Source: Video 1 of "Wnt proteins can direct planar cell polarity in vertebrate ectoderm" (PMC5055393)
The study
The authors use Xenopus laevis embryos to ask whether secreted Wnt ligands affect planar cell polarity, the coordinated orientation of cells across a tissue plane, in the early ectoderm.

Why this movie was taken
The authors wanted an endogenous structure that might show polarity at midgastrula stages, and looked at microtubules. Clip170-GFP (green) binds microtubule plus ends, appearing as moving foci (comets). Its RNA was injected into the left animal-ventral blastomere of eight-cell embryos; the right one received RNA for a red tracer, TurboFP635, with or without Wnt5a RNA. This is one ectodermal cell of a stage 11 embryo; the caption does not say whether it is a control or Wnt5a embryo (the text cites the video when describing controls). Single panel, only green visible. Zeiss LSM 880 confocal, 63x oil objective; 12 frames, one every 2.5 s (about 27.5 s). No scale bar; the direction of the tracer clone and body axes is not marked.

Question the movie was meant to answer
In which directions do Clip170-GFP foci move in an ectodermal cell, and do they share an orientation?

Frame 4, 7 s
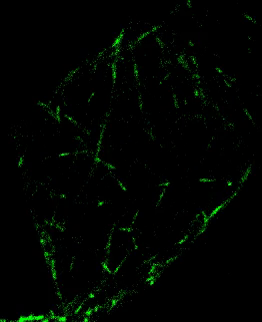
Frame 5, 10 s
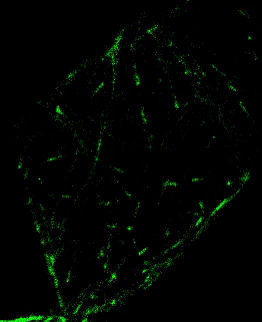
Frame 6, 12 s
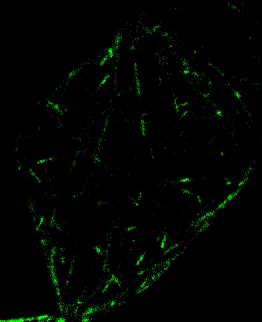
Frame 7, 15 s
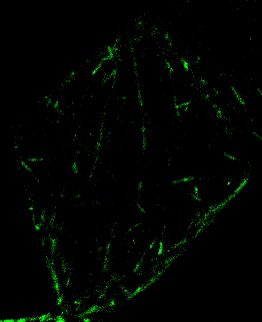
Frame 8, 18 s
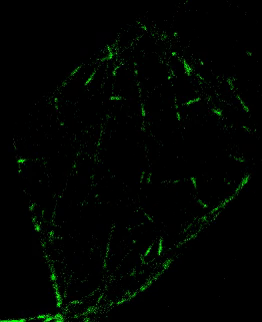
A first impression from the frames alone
Both directions of plus-end growth reuse one narrow track, suggesting an antiparallel bundle. Seen: one Clip170-GFP comet runs from below the broad end into mid-cell by about 15 s. Another follows almost the same line from 18 to 28 s. From 20 s an opposing comet grows toward the broad end on nearly that line, and at 22 s the two form one long dotted line before passing at 25 to 28 s. Known: crosslinkers such as PRC1-family MAPs can hold antiparallel microtubules together. Inference: the cell may have a shared axis fixed by a few long-lived bundles that carry no net polarity. Counting comets as independent would then overstate the evidence for alignment, because several come from one track. Chance overlap of separate microtubules is possible in a single plane.

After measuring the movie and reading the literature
Opposing microtubule tip crosses, not shares, the track
In one frog embryo skin cell, one pair of growing microtubule tips followed the same line in the same direction, but the single tip growing the opposite way only crossed that line at about 18 degrees, so the movie does not show a two-way bundle.

Microtubules grow at their plus ends, which Clip170-GFP marks as moving comets. The first reader saw comets running both ways along one line in a Xenopus ectoderm cell and proposed an antiparallel bundle: microtubules of opposite polarity held together. What could not be tested comes first. There is one cell, one plane, no tubulin or crosslinker label and no other movie, so what holds any shared line is unknown.

The opposing comet, C (1 of 1), does not follow the line. It can be tracked from 7 s, well to one side, meets the line at 20-22 s and leaves on the other side, almost 9 pixels away by the end. It crosses B's path at 17.7 degrees, 14.5-21.6 when whole frames are resampled. It stays close for 5-20 pixels, depending on how B's path end is drawn, about what a plain crossing gives. Against randomised tracks this is no better than chance, p 0.07 to 0.44, while a synthetic antiparallel comet on the line is detected, p 0.03. Two things count against my reading: the lowest p is near the margin, and C is tilted least in the frame where it meets the line. A brief interaction is therefore possible, though C never takes B's direction. The anti-directional recurrence score is also raised in the corridor, but is smeared sideways and partly due to a last-frame spot with no readable direction. The long dotted line at 22 s is three comets momentarily end to end: B, C and a dim downward comet D that probably ran beside A earlier.

The same-direction half survives, as one pair. A and B follow each other about 10 s apart with matched speed and heading and a mean separation of 0.8 pixel, about one comet's lateral spread. The statistics are borderline: p 0.16 on the first randomisation and 0.035-0.05 on stricter ones chosen after seeing the pair. Elsewhere in the cell directed reuse is weak and mixed, so I make no claim for the whole cell.

The simplest account is one same-polarity shared path plus one oblique crossing. Two parallel microtubules and repeated growth on one cannot be separated.

The source paper pools trace angles and mentions neither shared tracks nor bundles; neighbouring figures show Pk3 only. The nearest paper opened describes plus ends guided along existing microtubules, and crossing is an accepted collision outcome in epithelia. What is left as new is a single pair in a new tissue, so interest is low.

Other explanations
Antiparallel crosslinked bundle (first reader): for, B and C come within 1 px at y 150-156 while opposed; against, C arrives and leaves at 14.5-21.6 degrees and the overlap is within chance. About 0.05.

Brief interaction of C with the track: for, C is shallowest in frame 10 and frames 9-12 lie 1.9-3.8 px off the straight extrapolation of frames 4-8; against, it never takes B's +6 degree tilt and above y 150 it is steeper to the axis (-14.3) than below y 173 (-8.5). About 0.1.

Chance overlap of A and B: for, p 0.16 on the coarse test and only 0.035-0.05 on post hoc strict ones; against, 0.8 px mean separation with matched speed and heading. About 0.3.

A and B as one microtubule (rescue behind a lead tip, a split comet, or lattice-bound spots) rather than a parallel pair: cannot be separated without a tubulin label.

Drift or spliced frames: excluded.

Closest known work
Nearest opened: PMC7394546 (passages): EB1-GFP comets in fly neuron somata turn and are guided along pre-existing microtubules by Kinesin-2. Same: plus ends following a shared line. Different: neurons, turning events, mechanism tested.

PMC5093320 (opened at passages): fly embryonic epidermis; aligned bundles follow cell shape, and its model uses angle-dependent zip-up, cross-over or catastrophe; the authors could not image microtubule-microtubule collisions. Same: epithelial plus-end tracking, crossing an expected outcome. Different: no single-track analysis in the passages read.

PMC4943857 (abstract only): Patronin/Shot foci stabilise minus ends that template new growth. PMC6200392 (abstract only): PRC1/Kif4A antiparallel bundles, which the geometry here does not need.

Left as new: only one same-direction pair and one crossing in a Xenopus gastrula ectoderm cell.

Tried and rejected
Coarse track-pair randomisation: 16 auto-linked tracks, one co-directional pair (A/B), p 0.16; no antiparallel pair at 2.5 px, one elsewhere at 27 degrees with the loosest setting. Low power.

Stricter randomisation with longest overlap: A/B p 0.035-0.05; antiparallel p 0.07-0.44. Overlap lengths depend on how path ends are drawn, so both versions are given.

Row-level bootstrap of the crossing angle (16.1-19.2) treats rows of one comet as independent; replaced by whole-frame resampling (14.5-21.6).

Undirected pixel recurrence: 0.136 at zero shift against about 0.023 at 8-10 px, 0.126 without the corridor; includes static or lattice signal, so not used as proof.

Direction-aware recurrence: injected antiparallel comet raised the zero-shift anti score from 18.6 to 59.1 per 1000, so a true case is visible.

A +/-4 px kymograph hides lateral offset and would wrongly suggest one track.

